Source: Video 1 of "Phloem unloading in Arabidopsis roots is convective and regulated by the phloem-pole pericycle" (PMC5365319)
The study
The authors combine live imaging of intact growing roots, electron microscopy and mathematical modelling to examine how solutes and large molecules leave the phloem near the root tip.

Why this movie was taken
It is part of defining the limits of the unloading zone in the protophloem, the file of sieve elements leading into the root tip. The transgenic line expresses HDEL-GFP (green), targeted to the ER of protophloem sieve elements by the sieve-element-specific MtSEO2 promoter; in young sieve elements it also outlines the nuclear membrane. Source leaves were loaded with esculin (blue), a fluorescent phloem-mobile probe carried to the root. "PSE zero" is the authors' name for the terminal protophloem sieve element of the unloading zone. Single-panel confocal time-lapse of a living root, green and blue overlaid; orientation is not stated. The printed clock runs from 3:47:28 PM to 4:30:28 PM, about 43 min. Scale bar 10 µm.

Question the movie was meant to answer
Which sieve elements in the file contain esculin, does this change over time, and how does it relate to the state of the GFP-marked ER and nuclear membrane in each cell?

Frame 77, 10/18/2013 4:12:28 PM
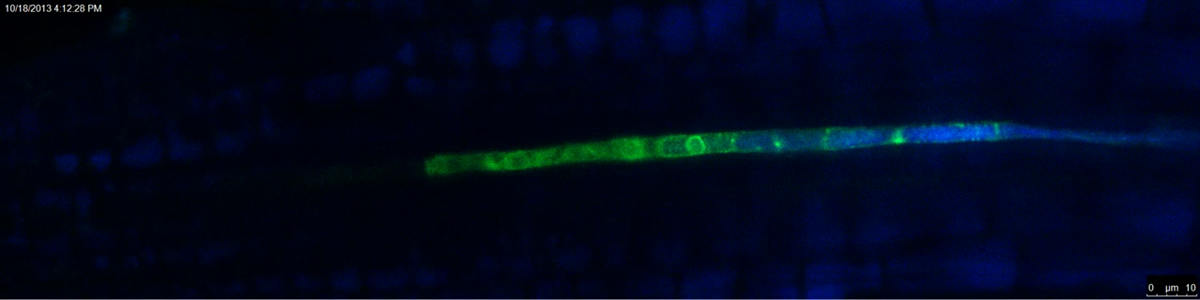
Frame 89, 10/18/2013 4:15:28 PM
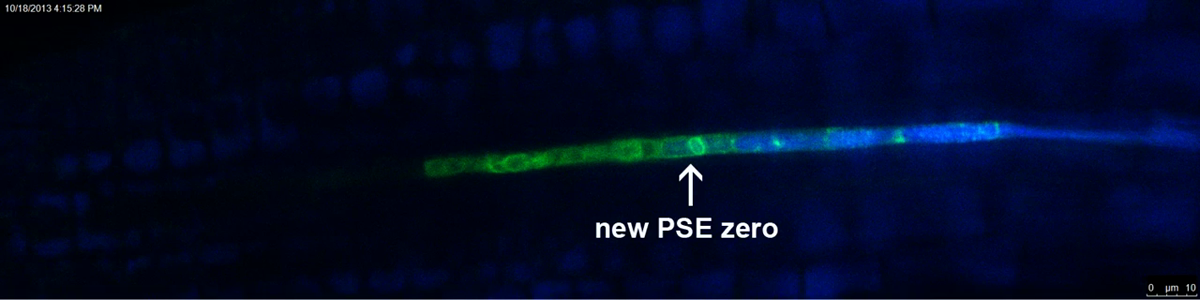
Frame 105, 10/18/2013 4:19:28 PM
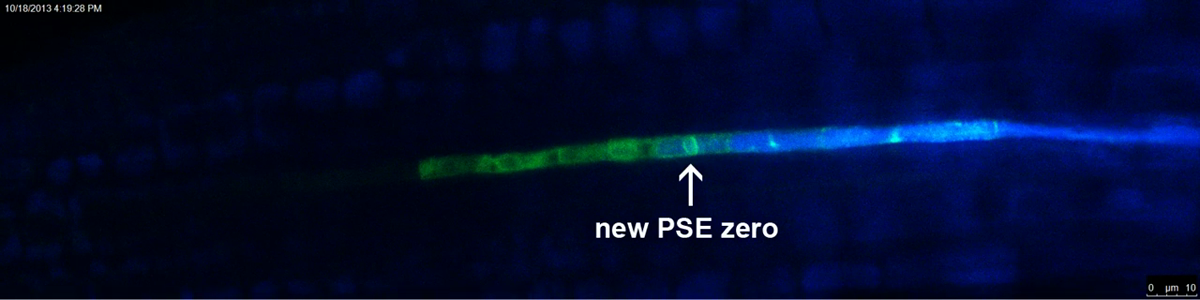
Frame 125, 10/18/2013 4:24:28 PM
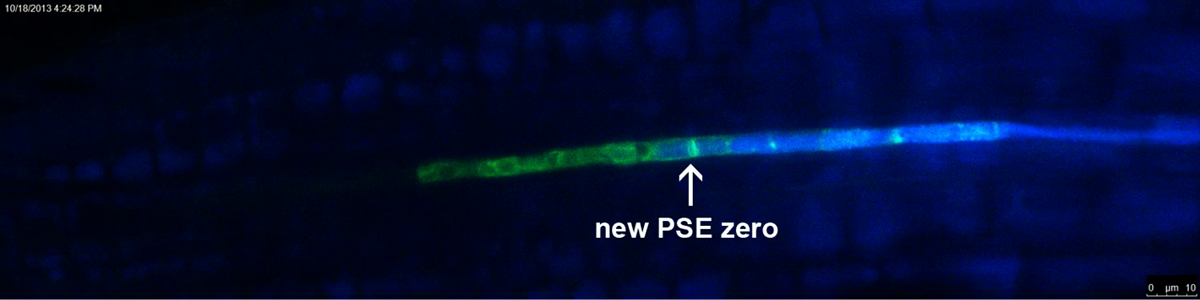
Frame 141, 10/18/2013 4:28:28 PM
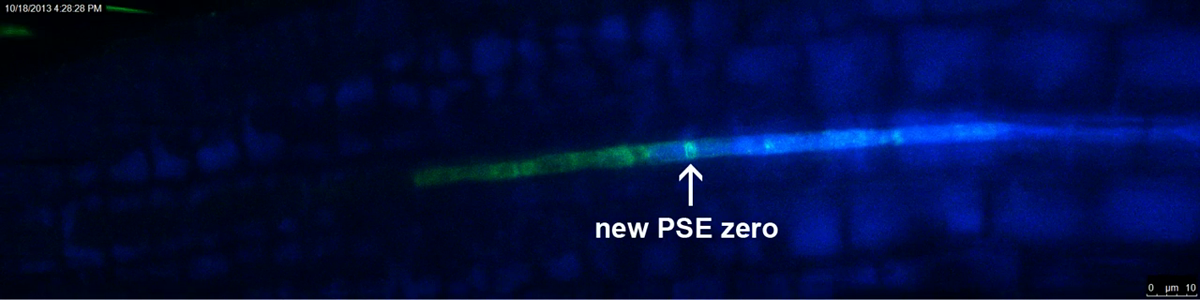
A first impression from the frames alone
Nucleus flattens along the file into a plate across the cell within about 15 minutes, then pauses. Seen: the HDEL-GFP ring shortens along the file from about 4:10, becomes taller than long, and is a slim bar by about 4:24 that persists to the end. Its extent across the cell changes little. Nuclei in the younger cells do not do this. Inference: this is a directional collapse rather than uniform shrinkage, and it is followed by a plateau with no visible breakdown. A flat nucleus rotating edge-on, or a changing optical section, could mimic it; a thin line near 4:20 followed by a ring again shows that focus matters.

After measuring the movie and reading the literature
Dying sieve-cell nucleus flattens along the file
In the one nucleus that could be followed, as a young root sieve cell joined the sugar-conducting line its nucleus lost about half its length along the file in roughly 15 minutes while hardly narrowing across the cell, becoming a bright slab that was still there when the movie ended.

The decisive test, a z-stack, does not exist, and only one nucleus can be followed. Everything below is 1 of 1 nuclei in one optical plane.

A protophloem sieve element loses its nucleus as it joins the conducting file. Here an ER marker outlines the nucleus and esculin reports contact with the phloem. The first reader saw the nucleus flatten along the file; the measurements bear this out.

After the opening, the movie holds 47 independent images 30 s apart; the first 56 frames are one still, followed by a 20 min gap. The nucleus shortens from 4.6 to 2.4 µm, mostly between about 4:11 and 4:24, while its width falls from 3.6 to about 3.5 µm over that time and 3.2 µm by the end. The axial slope is about six times the transverse one. It is the same at every threshold and blue correction tried and in sharper and blurrier images (-0.71 and -0.67 px/min), so focus is not the cause. The adjacent younger nucleus keeps its outline, judged by eye because my automatic measure of it failed.

Some results go against the original reading. The plateau is not a clean pause: slow shrinkage continues on both axes, and the thinnest bar near 4:24 is partly focus. Summed green falls about an eighth by 36-40 min and about a quarter by the end, so the marker is mostly, not fully, kept. The slab may not be the endpoint: the next older cell already holds a stable, roughly round body 1.2-1.5 µm wide, an inference from a neighbour.

The order of events is worth noting. Esculin is in the cell at 4:07, minutes before the ring shortens: 21-27 units above the flanking tissue, against 2 in the younger cell, with a weaker signal already at 3:47. The paper's text puts nuclear degeneration first, although its legend says the two coincide. The nucleus moves toward neither end, so simple pushing by sap is unlikely. The cause is untested.

A flat nucleus turning edge-on would look similar; the hollow starting ring and one-way change argue against it without excluding it. No other movie marks this envelope.

The source paper pictures the event in Fig 1C-E as degradation, without direction, rate or shape in the passages read. Nuclear shrinkage in protophloem is known, and in poplar the nucleus blebs and ruptures. I did not find the axial collapse described, but Furuta 2014 was not read. The result is a modest, testable detail.

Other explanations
1. A flat nucleus turning edge-on (about 15%). For: one plane; a tilted outline; the same projected change would result; no test available can exclude it. Against: it would need to begin face-on, yet frames 76-84 show a hollow ring with a bright rim; the shortening is gradual and one-way.
2. Changing optical section (under 5% as whole cause). For: frames 62-64 and 108-112 are visibly out of focus and single values shift by 1-3 px. Against: the same slope in sharper and blurrier images and no correlation with focus.
3. Uniform shrinkage (under 5% to 37 min, in the imaged plane). Against: slopes differ about sixfold. For, late on: after 37 min both axes shrink at similar rates.
4. Blue bleed or display saturation. Against: subtracting 0.2 x blue leaves the result unchanged; channels were scanned sequentially (Methods). Late frames are brighter and less trustworthy.
5. Imaging or esculin damage. Cannot be excluded with one root. Against: the younger neighbour does not flatten and 2 older cells already held remnants in the first image.

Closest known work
Nearest: PMC5365319 (opened, source). Same nucleus; pictures ring to bar in Fig 1C-E and calls it degradation with lasting remnants. Left as new: the axis, the rate, the retained marker and esculin entry before shortening.
PMC5665488 (passages opened): states, citing Furuta 2014, that the protophloem nucleus shrinks during differentiation; no direction or live time course in those passages.
PMC11904893 (passages opened): poplar root metaphloem by TEM; blebs and invaginations, then envelope rupture; different route, fixed tissue.
PMC5762813 (passages opened): review; NAC45/86 and NENs needed for nuclear degradation; asks how often enucleation takes place.
PMC6409547 (passages opened): review; pore opening reported around or right after enucleation; no nuclear shape.
PMC10489895 (passages opened): review; no flattening found.
Furuta et al. 2014 (Science) was not read and PMC8730638 was not available; an earlier description cannot be excluded.

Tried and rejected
Automatic edge measurement of the adjacent younger nucleus: 10-43 px because its outline is weak; rejected, so that control rests on images by eye. Sap pushing the nucleus downstream: no displacement found. A sharp plateau after 4:24: not supported. Focus as the cause: tested, not supported. Segmentation of frame 10 failed (13 x 4 px fragment), so t=0 size is by eye. Videos 2-4 as repeats: no usable envelope marker. Frames 1-56 as a time series: a single still image.

